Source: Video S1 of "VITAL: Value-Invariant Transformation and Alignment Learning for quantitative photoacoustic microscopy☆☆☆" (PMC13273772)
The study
The authors develop a computational method to align images from fast optical-resolution photoacoustic microscopy, which images blood vessels through light absorption by haemoglobin, without interpolating signal values. They test it on the brain of living, isoflurane-anaesthetised ICR mice, with scalp and skull removed over the imaged region.

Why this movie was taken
It shows functional maps from one representative 47-frame sequence after alignment. Inhaled gas was switched from air to nitrogen for 125 s, then back to air; the switch times are not marked in the first or last frame. Left: relative blood oxygen saturation (sO2, colour bar 0-100%, dark green low, orange high), from 558 and 532 nm signals. Right: relative blood flow speed (colour bar 0 to about 10 mm/s, blue low, yellow high), from 545 and 532 nm signals. Plots below trace both quantities over time in ROI1 (green, vein) and ROI2 (red, artery; vessel types from the paper's related figure), with shaded bands. The clock runs from 0.1 to 6.5 min, roughly 8 s per frame (inferred); playback is labelled 83.3x. No spatial scale bar.

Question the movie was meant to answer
How, if at all, do oxygen saturation and flow speed in different brain vessels vary over the gas challenge?

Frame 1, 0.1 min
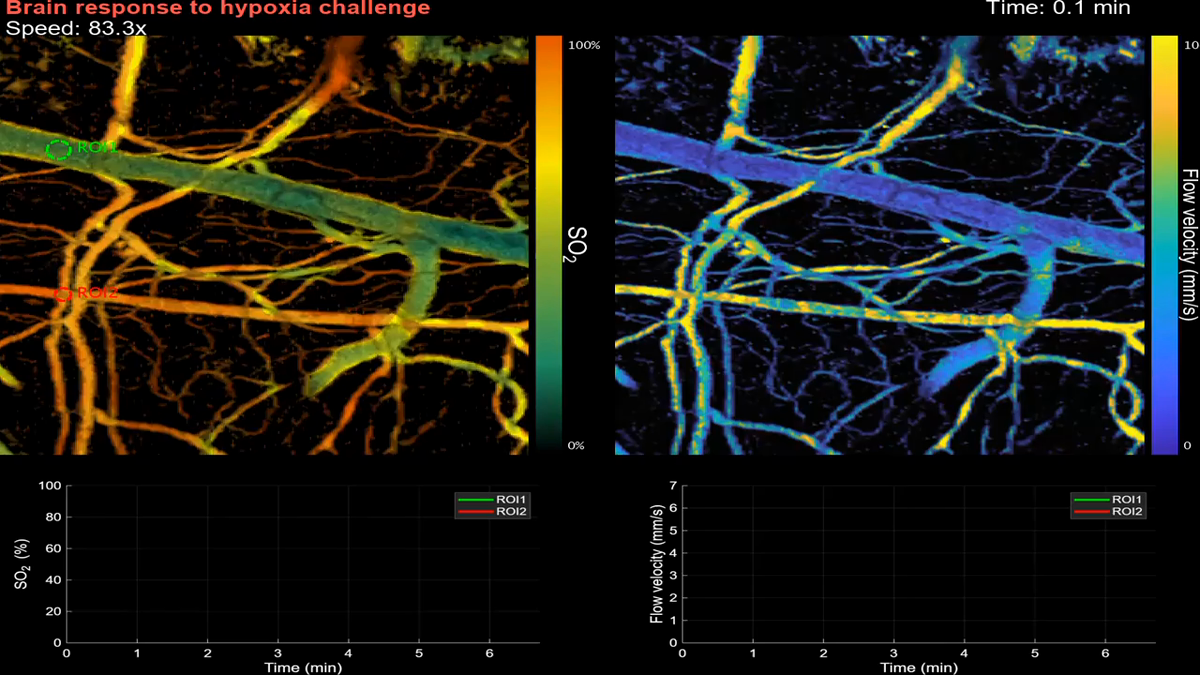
This is the surface circulation of a living mouse cortex, read through haemoglobin in its red cells. Pial arteries deliver oxygen-rich blood to branches that feed the cortex; capillaries release oxygen to neurons and glia, and converging venules return the partly deoxygenated blood to veins. Venous saturation therefore reflects the balance between oxygen supply and consumption. Breathing nitrogen will cut oxygen loading in the lungs, testing how far arterial and venous haemoglobin desaturate and whether flow changes in compensation. In other work, 2 min of 3% oxygen lowered saturation by about 70% in mouse cortical arteries and 85% in veins, and enlarged the vessels (PMC9110749). Severe oxygen loss can instead depress the heart and blood pressure, and isoflurane, itself a vasodilator, may leave less reserve.

The brain now appears to be at its air-breathing baseline, although the gas is not marked and the traces are still empty. The ROI2 artery and its neighbours carry highly saturated blood, whereas the broad ROI1 vein sits around the middle of the scale or lower, showing that tissue is extracting oxygen. A wide tributary joins this vein with slightly more saturated blood. Slender branches read as high as the arteries, perhaps partly because their signals are weak. Flow is fast in the arteries and only about 2 mm/s in the vein, as expected when a wide vessel carries collected blood. Both maps are relative, so local patchiness along one vessel probably reflects measurement variation.

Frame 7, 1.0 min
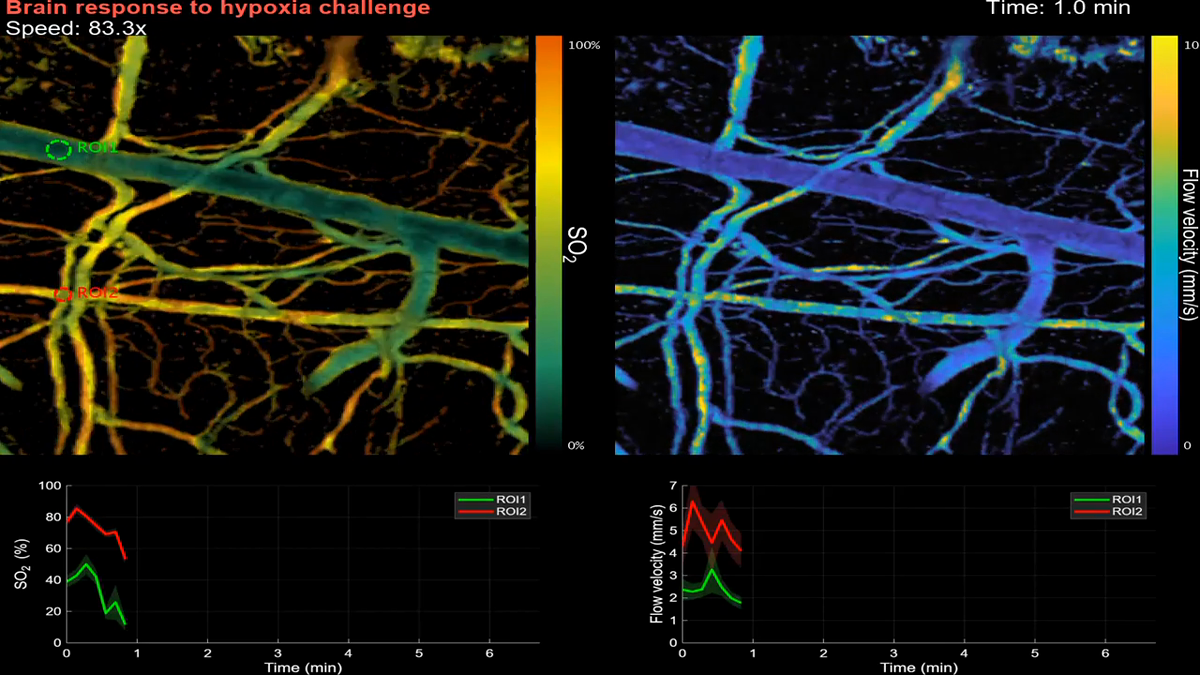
The brain's blood supply is now losing oxygen, most likely because nitrogen has reached the lungs and red cells arrive under-loaded. Most of the arterial network and the vein's middle stretch hold their saturation until about 0.7 min, then fall together over the next two or three samples. ROI2 arterial saturation goes from about 85% to 53%, most steeply at the end; the ROI1 vein falls unevenly from about 50% to 12%. The gap between them stays mostly around 40 points, suggesting that tissue still removes a similar amount of oxygen per volume of blood. That is a rising fraction of a shrinking supply, and it leaves venous blood almost no reserve.

Flow shows no network-wide compensatory speeding. ROI1 speed jumps once, from about 2.4 to 3.3 mm/s at 0.6 min, but the rest of the vein does not speed up, so this is probably local measurement variation. From about 0.7 min the arteries slow as they desaturate, although ROI2's 4.1 mm/s is close to its noisy starting value; ROI1 ends near 1.8 mm/s. Falling cardiac output or pressure could explain this, as could arterial dilation, which lowers speed without necessarily lowering volume flow, but no clear widening is visible. The slender vessels desaturate less, perhaps because their weak signals are less reliable.

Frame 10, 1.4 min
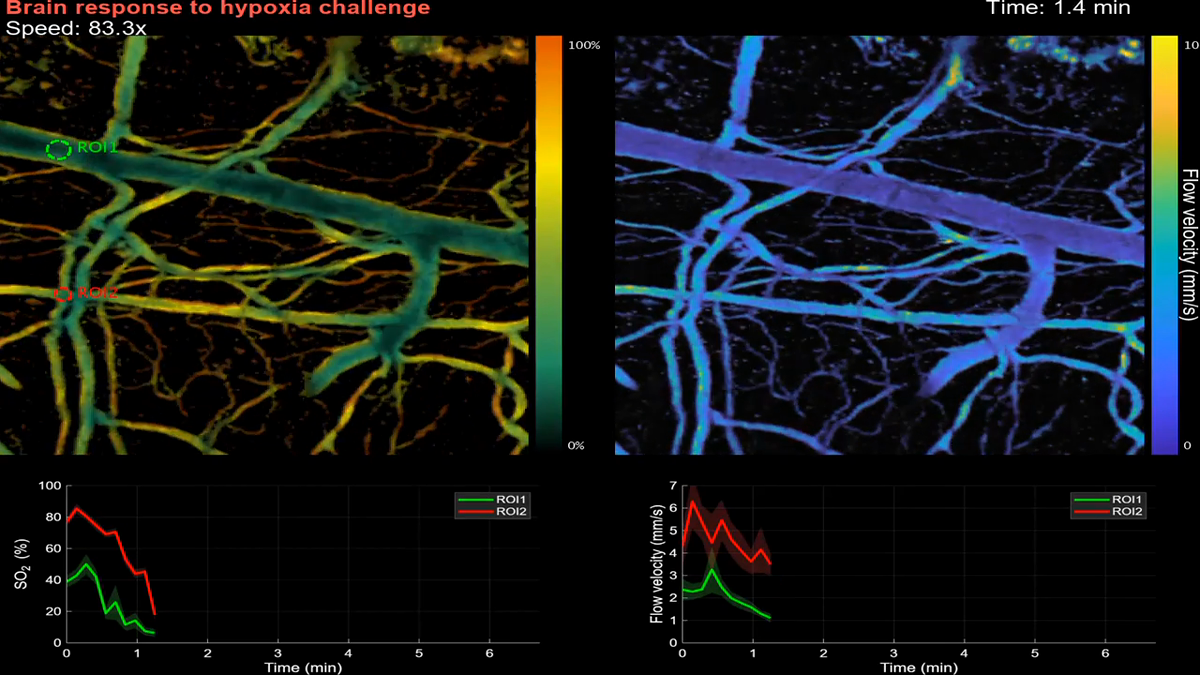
The cortex is now running short of oxygen from two sides: each volume of arterial blood carries less, and the blood moves more slowly. ROI2 arterial saturation drops to about 44%, pauses, then reads 18% in the last sample, while the ROI1 vein bottoms out near 6%. The last fall reaches much of the arterial network, although ROI2 drops furthest. Probably lung oxygen has reached the steep part of haemoglobin's binding curve, where small pressure losses cost much saturation. With so little oxygen left to extract, the artery-vein gap should narrow. It is only about 12 points at ROI2 now, but that rests on a single sample.

Desaturation is uneven: the paired vessels beside ROI2 darken toward venous levels, while the long artery crossing them stays nearer mid-scale, so ROI2 may overstate the general fall. Slender vessels reading higher than their feeders are biologically implausible, supporting weak-signal bias.

Venous speed falls steadily to 1.1 mm/s while the vein keeps its width, suggesting reduced volume flow, probably from cardiac depression or low blood pressure. Arterial slowing is widespread, though noisy at ROI2 (3.5 mm/s), and the surface arteries neither narrow nor widen noticeably.

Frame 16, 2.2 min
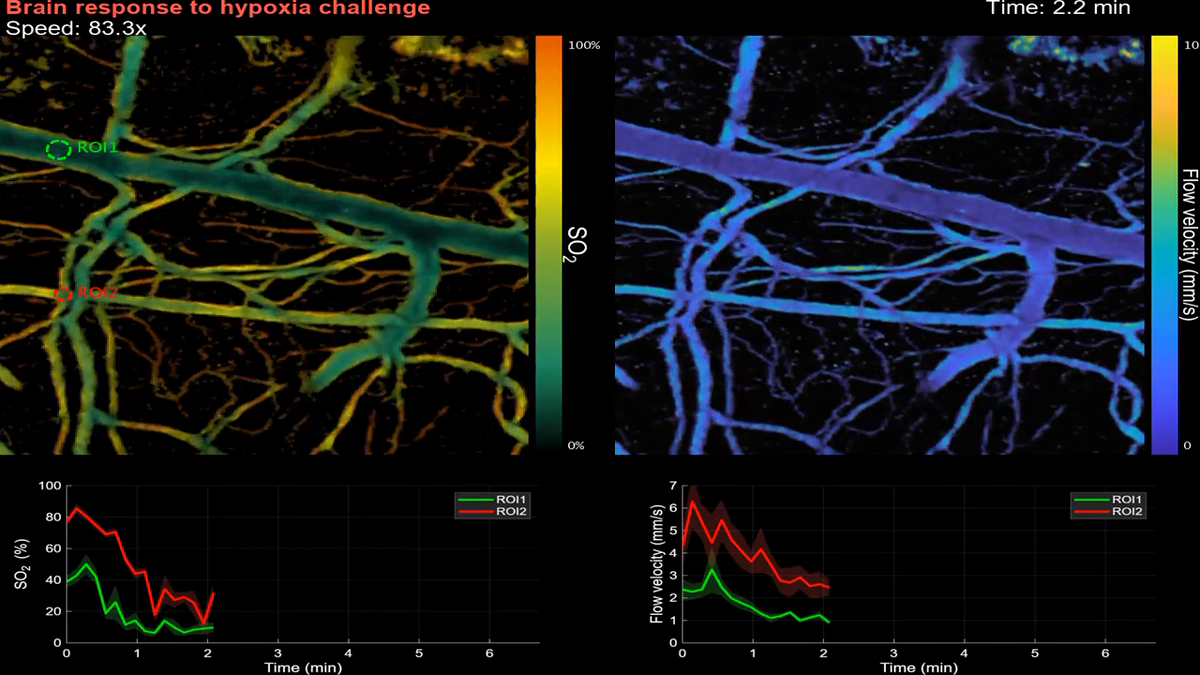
The cortex has settled into a severely oxygen-starved state, and its perfusion is still weakening. After the steep fall, ROI2 arterial saturation rebounds to about 33% and fluctuates mostly between 25% and 35%, while the ROI1 vein stays near 7–14%. The artery-vein gap is mostly close to 20 points, about half its starting size, so some oxygen is still being extracted.

Arterial speed drops to about 2.8 mm/s, then drifts to 2.4, while venous speed hovers near 1 mm/s. Slowing throughout the arterial network, without obvious narrowing, still favours weak cardiac output or low pressure over constriction of the surface arteries. With both saturation gap and venous speed roughly halved from baseline, and the vein's width unchanged, the tissue is probably consuming much less oxygen because supply limits it.

ROI2's dip to 12% and return to 31% at the end is not convincing reoxygenation: the vein does not follow, and neither the paired arteries around ROI2 nor the long artery change with it.

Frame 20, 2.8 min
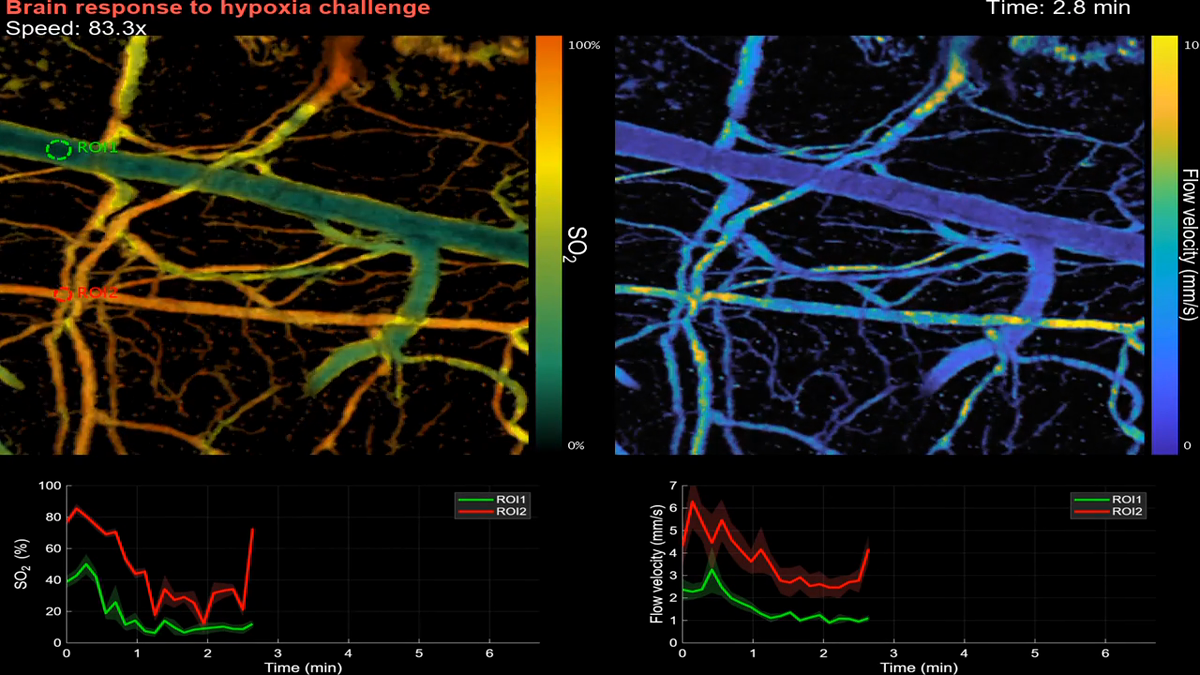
Reoxygenated blood has reached the cortical arteries, most likely because air has returned to the lungs, but the draining vein has barely responded. ROI2 saturation hovers near 33%, dips to 21%, then leaps to about 72% within one sample, roughly 8 s. Unlike the earlier single-point jumps, this one involves nearly the whole arterial network, including both paired vessels beside ROI2, which therefore behave as arteries.

The ROI1 vein reaches only about 12%, and its wide tributary remains poorly saturated. The roughly 60-point gap does not measure steady extraction: venous blood probably entered the capillaries before recovery, and starved tissue may be taking up much of the new oxygen.

ROI2 speed rises from about 2.8 to 4.1 mm/s, with patchy fast stretches along the arteries. Reoxygenated heart muscle may be restoring pressure. Yet venous speed stays near 1.1 mm/s along the whole vein, and the surface vessels keep their widths, so increased volume flow is unproven; the saturation change could also bias the speed estimate.

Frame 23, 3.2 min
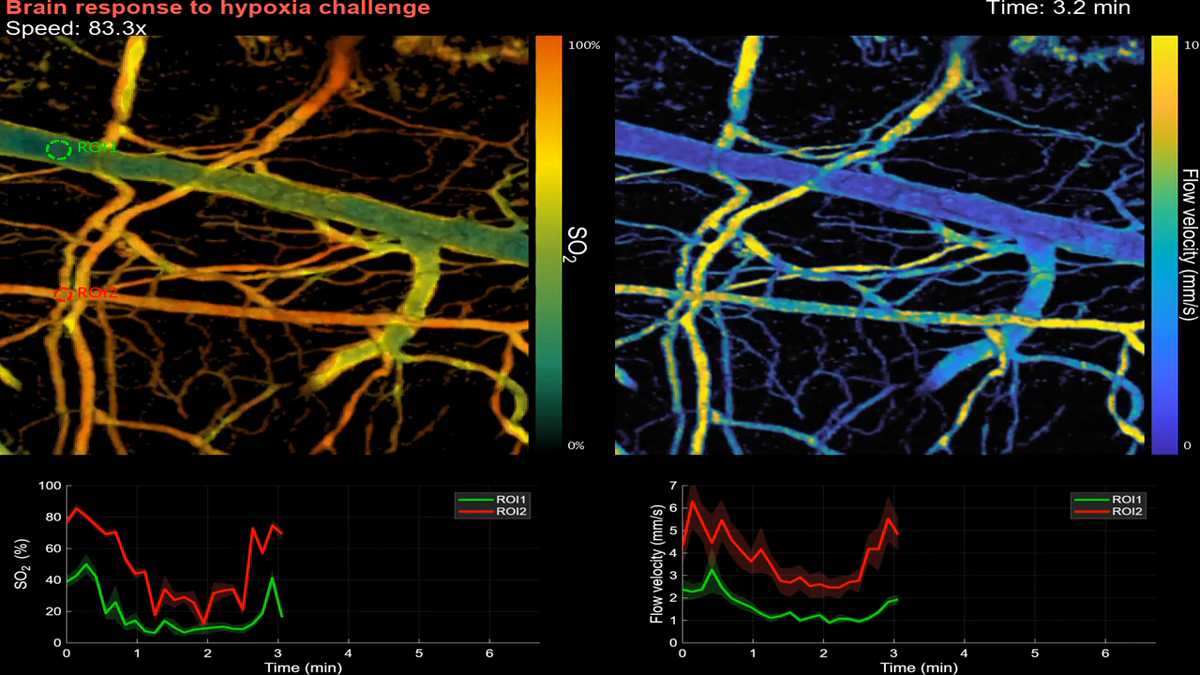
Reoxygenation is now passing through the cortical capillaries into the veins, and blood flow is recovering too. The arteries stay well oxygenated: ROI2 goes from 72% to 58%, then 75% and 69%, but the dip is largely confined to the vessels around ROI2 and the long artery beyond barely changes, so it is not a general loss of arterial oxygen. The veins brighten later, with the wide tributary reaching roughly 50–65% and much of the main vein nearer 40%, so more oxygen is surviving passage through the tissue. ROI1 remains unreliable, jumping from 18% to 41% and back to 17%, so venous recovery looks uneven; differently drained streams or measurement variation could explain this. The tributary also carried more oxygen than the main vein at the start, so its lead may be its usual state.

Venous speed climbs steadily from 1.1 to nearly 2 mm/s without visible narrowing, making increased volume flow now likely. It keeps rising while ROI1 saturation falls, which weakens saturation bias as the explanation. The arteries speed up first, reaching their starting speeds by about 3.1 min, with ROI2 peaking near 5.5 before 4.8 mm/s; the vein lags by a sample or two. Recovering cardiac output is a probable driver, but no arterial widening is visible and an overshoot above baseline is not established at either ROI.

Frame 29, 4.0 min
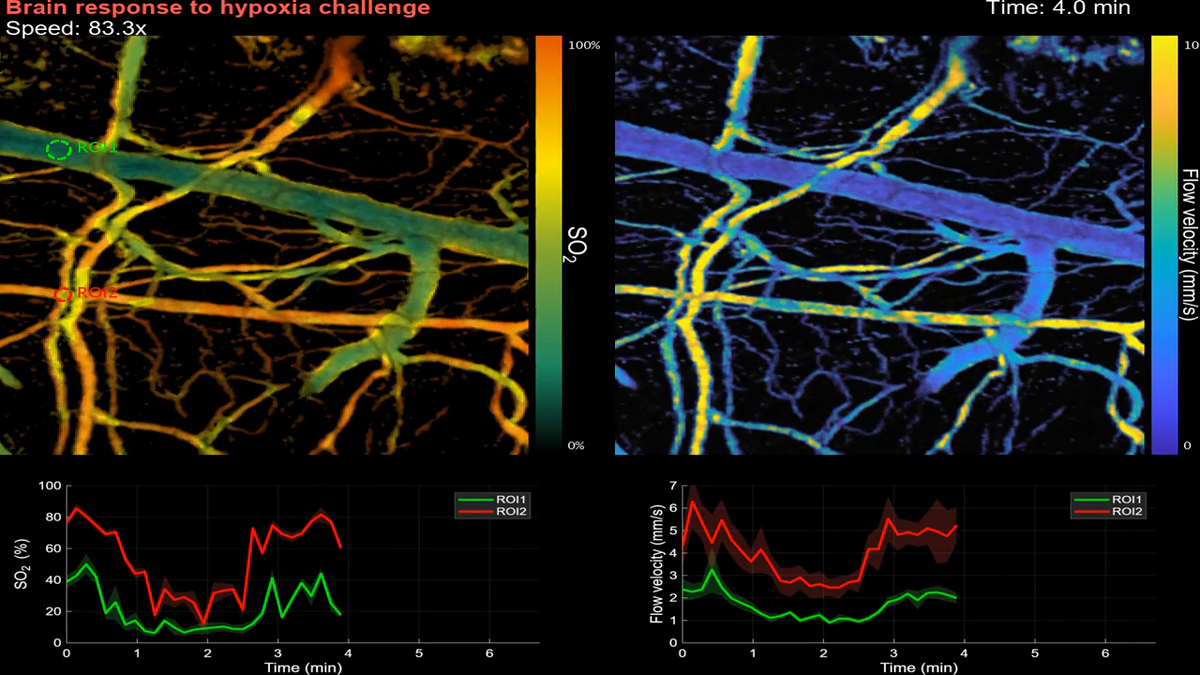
Cortical perfusion has nearly recovered and levelled off, while blood oxygenation is mostly restored but still unsteady. Venous speed holds around 1.9–2.3 mm/s, close to its starting value, and ROI2 arterial speed stays near 5 mm/s, within its noisy early range. The heart and pressure have probably recovered enough to sustain flow, with no sign of a prolonged overshoot.

ROI2 saturation climbs from about 69% to 82%, then drops to 60%; the ROI1 vein swings up to 44% and back to about 17%. The final drop affects vein and artery almost together, unlike the delayed venous rise during recovery, and the long artery stays well oxygenated. Measurement variation is therefore likelier than a second hypoxia, although a brief breathing change remains possible.

The wide venous tributary, brightest at about 3.3 min, then settles back close to its starting oxygenation despite steady flow. Its brief peak could be reperfused tissue that had not yet resumed full oxygen uptake, but sample-to-sample swings of similar size make this tentative.

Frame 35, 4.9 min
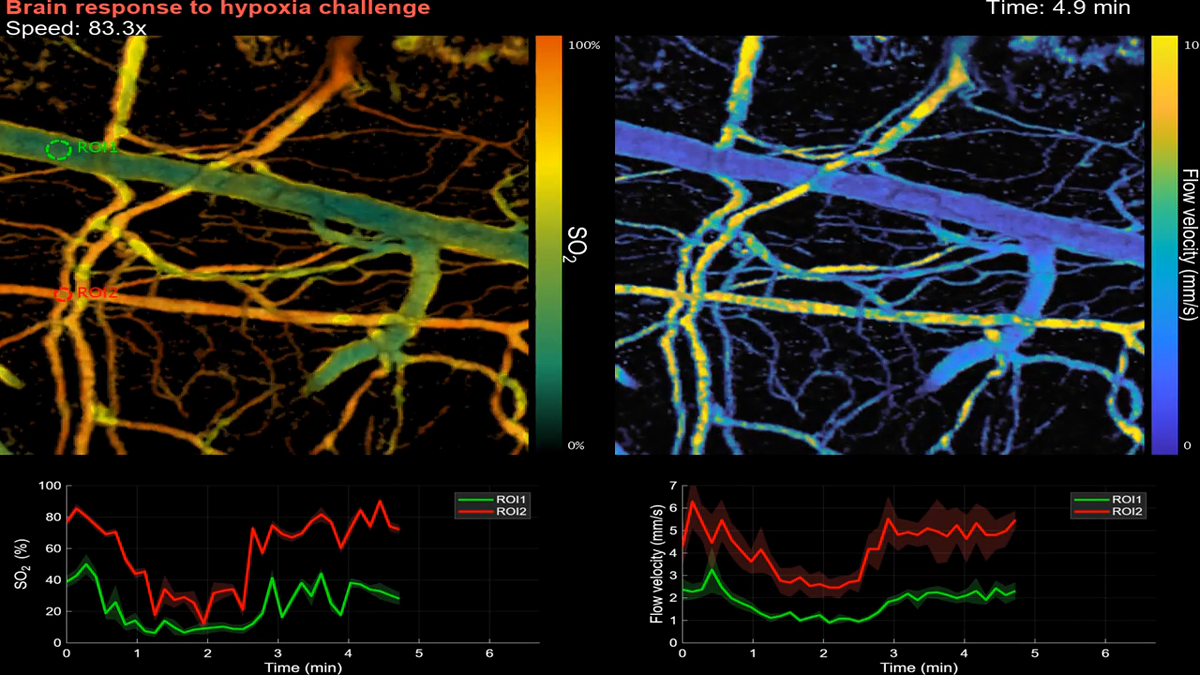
The cortex is holding a nearly recovered steady state: its arteries are well oxygenated, its flow is stable, and the draining vein is still somewhat low in oxygen at ROI1. ROI2 saturation alternates between about 72% and 90%, within or near its starting range, with speed around 5 mm/s. The ROI1 vein rebounds from 17% to 38% in one sample, so the shared drop at 4.0 min was probably not a second hypoxia.

ROI1 saturation then slides smoothly to 28%, below its starting 39–50%, while venous speed stays near its starting value at 2–2.4 mm/s. The artery-vein gap, mostly about 40–45 points, also resembles baseline, suggesting that oxygen consumption has largely returned. Slightly greater extraction could explain the venous slide, but the main vein's middle stretch and the tributary rise and fall on their own, with no matching decline, so a general rise in extraction is not supported.

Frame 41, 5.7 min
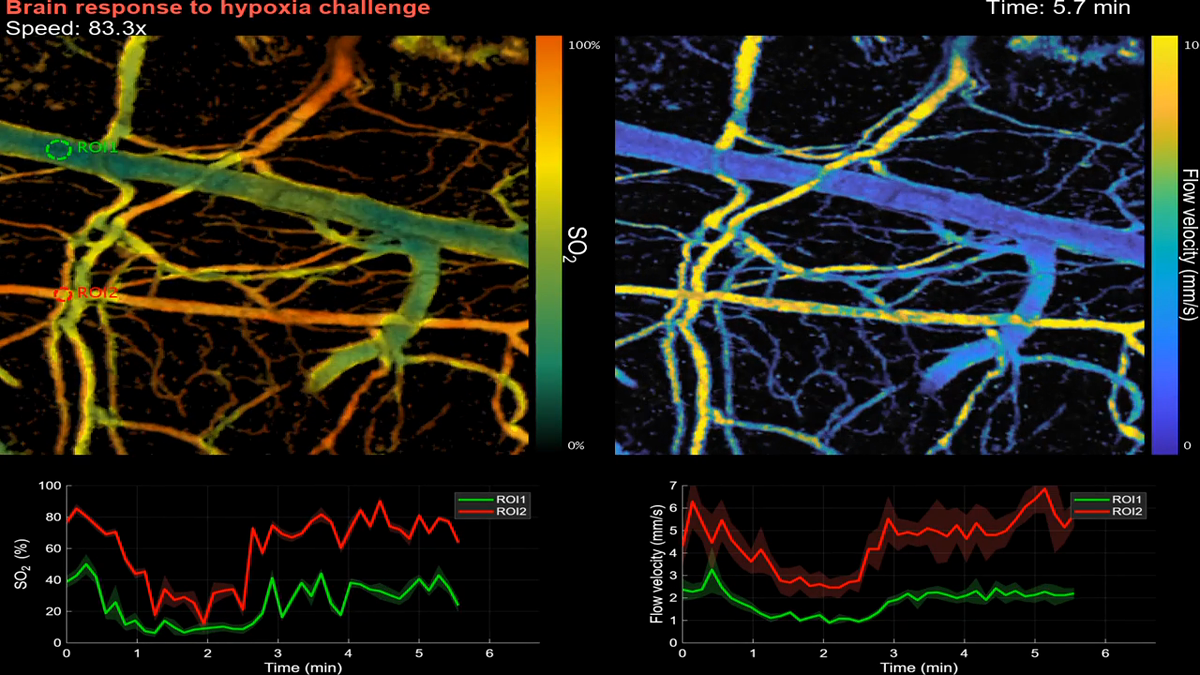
The cortex remains in its recovered state, with steady venous drainage and an artery-vein oxygen gap of about 35–45 points, so supply and consumption still look balanced near baseline. ROI1 venous speed holds at 2.1–2.3 mm/s. ROI2 arterial speed climbs over several samples to about 6.9 mm/s, then returns to 5.1–5.5. Renewed arterial tone could speed blood through a narrower vessel without raising volume flow, but no narrowing is visible and the uncertainty is wide; with the vein unchanged, this does not establish hyperaemia.

ROI2 saturation mostly stays between 70% and 80%, then ends at 64%, while ROI1 rises to about 43% before falling to 24%. These dips recur within single samples, hitting the paired arteries and the nearby vein together while much of the long artery stays well oxygenated. The venous tributary once brightens as that neighbourhood dims. Region-wide dips that ignore vessel type point to measurement variation, strengthening that reading of the 4.0 min drop and making renewed hypoxia unlikely.

